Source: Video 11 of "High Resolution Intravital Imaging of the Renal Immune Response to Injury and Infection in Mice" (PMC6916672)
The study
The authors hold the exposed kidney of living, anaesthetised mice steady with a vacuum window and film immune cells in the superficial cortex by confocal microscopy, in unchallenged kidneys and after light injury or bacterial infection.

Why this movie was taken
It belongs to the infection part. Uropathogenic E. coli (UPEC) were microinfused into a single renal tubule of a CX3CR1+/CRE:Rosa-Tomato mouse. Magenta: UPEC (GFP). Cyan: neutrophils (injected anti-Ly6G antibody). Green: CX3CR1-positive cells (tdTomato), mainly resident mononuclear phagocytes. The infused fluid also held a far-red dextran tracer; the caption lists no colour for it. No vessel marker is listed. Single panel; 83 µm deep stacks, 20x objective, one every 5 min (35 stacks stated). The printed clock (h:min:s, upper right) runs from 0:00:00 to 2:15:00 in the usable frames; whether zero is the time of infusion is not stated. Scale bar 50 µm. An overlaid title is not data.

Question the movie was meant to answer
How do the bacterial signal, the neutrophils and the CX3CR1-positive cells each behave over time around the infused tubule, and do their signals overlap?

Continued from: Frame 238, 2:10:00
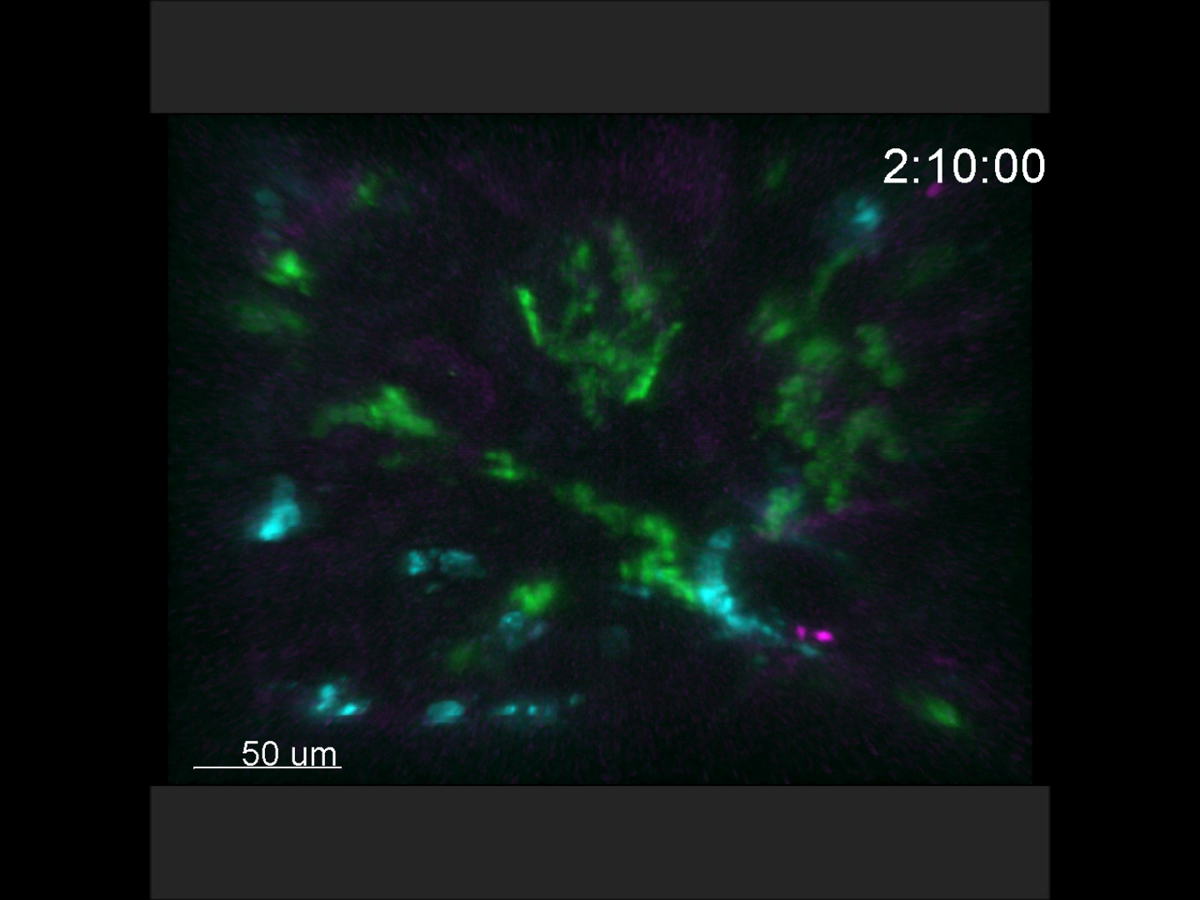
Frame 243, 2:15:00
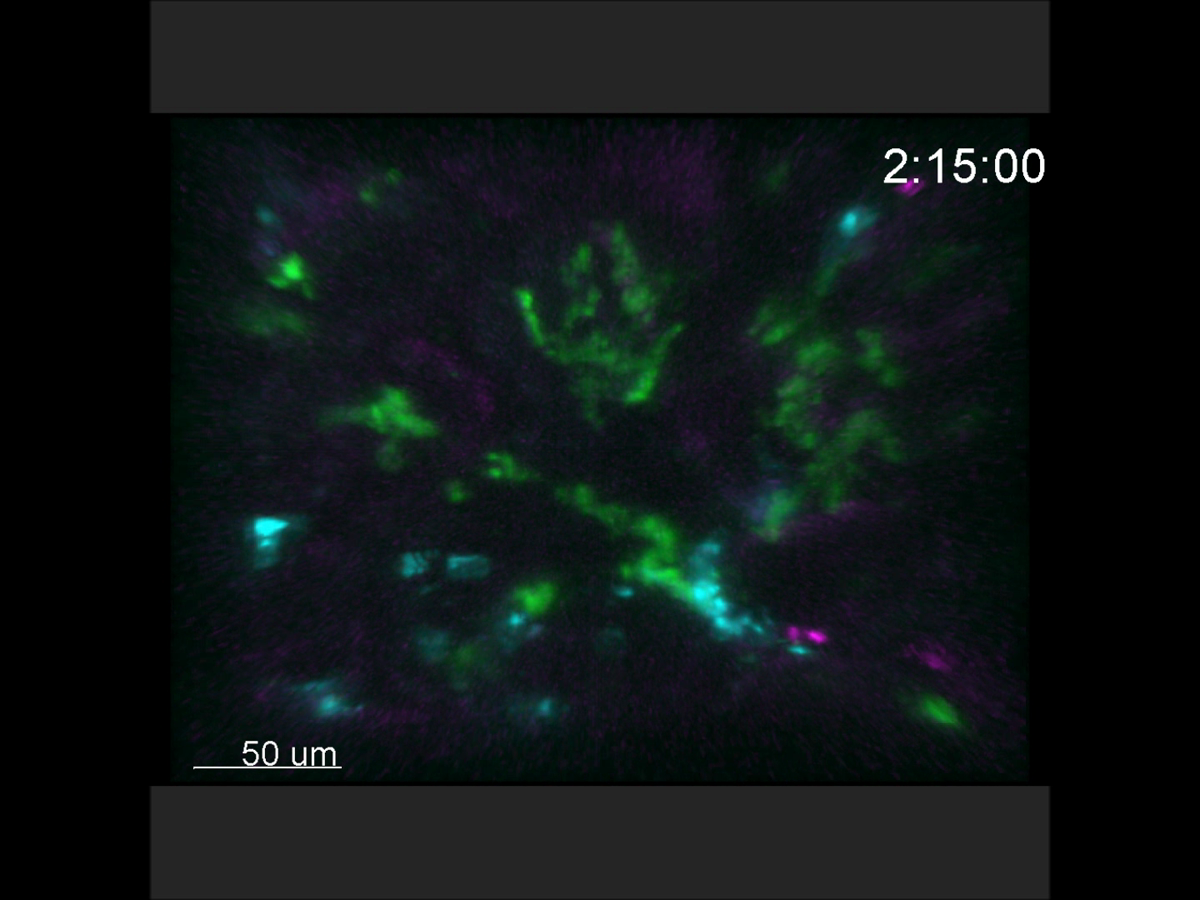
Neutrophils remain engaged at the infection but are rearranging, and no UPEC signal has returned to the original focus. The Ly6G-positive band has become more punctate, and the small Ly6G body beside the two satellites has brightened. It still lies about 5 µm from them, as it has for most of the past hour. The bodies and this neighbour have shifted together by about 3 µm, undoing the step seen five minutes earlier, so the shift does not show bacteria being moved. Neither body is enclosed, so this is proximity, not visible uptake. Diffuse UPEC-channel signal about 40 µm beyond them has strengthened in this stack; it could be bacteria in another tubule segment, but the channel's background has risen across the whole cortex, so tubular background or a depth change is at least as likely.

Farther away, one neutrophil at the tissue edge has vanished and its neighbours have dimmed, while one of the paired cells has moved about 5 µm. The neutrophil beside the isolated CX3CR1-positive cell has regained a bright spot.

Small, rounded CX3CR1-positive bodies have emerged near the otherwise fixed network, possibly mobile monocytes or a depth change, so "fixed" describes the main network only. Overall, mobile neutrophils account for the convergence and most of the new overlap; bacterial killing remains unproven.

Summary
UPEC infused into one tubule draw circulating neutrophils into cortex where CX3CR1-positive phagocytes already form a largely stationary network. At 0:00 a compact UPEC focus abuts a phagocyte chain and Ly6G-positive cells are scarce. Scattered neutrophils appear at 0:05 and about a dozen are visible by 0:15, when a Ly6G-positive group 20 µm from the focus already carries UPEC signal. Ly6G touches the focus at 0:20. Many distant cells come and go between stacks, which fits brief arrest in capillaries or crawling, although continuing antibody labelling may inflate the influx. From 0:55 to 1:10 neutrophils converge into a dense cluster over the bacteria; in wounds, LTB4 released by clustering neutrophils drives such swarming [PMC7372224]. The UPEC focus breaks into lobes at 1:10 but keeps its area (about 120 µm²) until 1:25. It then falls to about 35 µm² by 1:45, a faint spot at 2:00 and nothing detectable from 2:05, while the cluster spreads into a curved band. Satellite UPEC signal persists to 2:15. Uptake with degradation is likely, but GFP quenching in phagosomes or displacement of bacteria could also remove the signal.

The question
The movie answers partly. Neutrophils accumulate at the UPEC focus, and the share of its area overlapping Ly6G rises from none (0:15) to about 70% at 1:10 and over 80% from 1:15. The bacterial signal there is then lost, but the satellites remain, so loss is local and incomplete. The loss is not masking, bleaching or defocus: UPEC reads through Ly6G, the satellites stay bright, and the adjoining phagocyte chain keeps its brightness. In the authors' companion movie of another infected tubule (Supplementary Video 9), UPEC-positive area instead rose about threefold between 90 and 145 min after infection, with neutrophils nearby but most of the lumen not covered by them. The main CX3CR1-positive network holds position; its overlap with UPEC is present at 0:00 and shows no increase before Ly6G arrives, after which the two cannot be separated. Neither early phagocyte uptake nor a signalling role is excluded. Projected deep stacks cannot separate engulfment from superposition, or tubule lumen from interstitium. The order of events supports neutrophil-mediated clearance, but one infected field without neutrophil depletion cannot prove cause or killing.

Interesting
1. Satellite UPEC bodies survive near neutrophils. They stay bright from about 1:25 to 2:15, although a small Ly6G-positive body sits within about 6 µm from 1:15 onward. Tubular epithelium may shield them, or that neutrophil may be on the far side of the wall. Persistence is clear, the cause uncertain. Depth-resolved imaging with labelled epithelium and a bacterial viability reporter would test this.

2. One site directly beside an isolated CX3CR1-positive cell, roughly 60–70 µm from the focus, holds Ly6G signal in every stack from 0:05, while neutrophils at the tissue edges exchange within minutes. That phagocyte may retain a neutrophil, or a capillary branch may simply slow it. Other profiles linger from about 0:40 at a site 30–45 µm from that phagocyte, which suggests contact with it is not required. Occupancy is clear, phagocyte control speculative. A vessel label and CX3CR1-cell ablation would separate these.

3. Dense clustering follows first contact by about 35–50 minutes, and the bacterial area falls only after clustering. Early neutrophils may need to amplify the signal, or bacteria or injured epithelium may release it late. The delay is fairly clear at five-minute sampling, the relay a guess. LTB4-receptor-deficient neutrophils and a sterile-infusion control would test it.

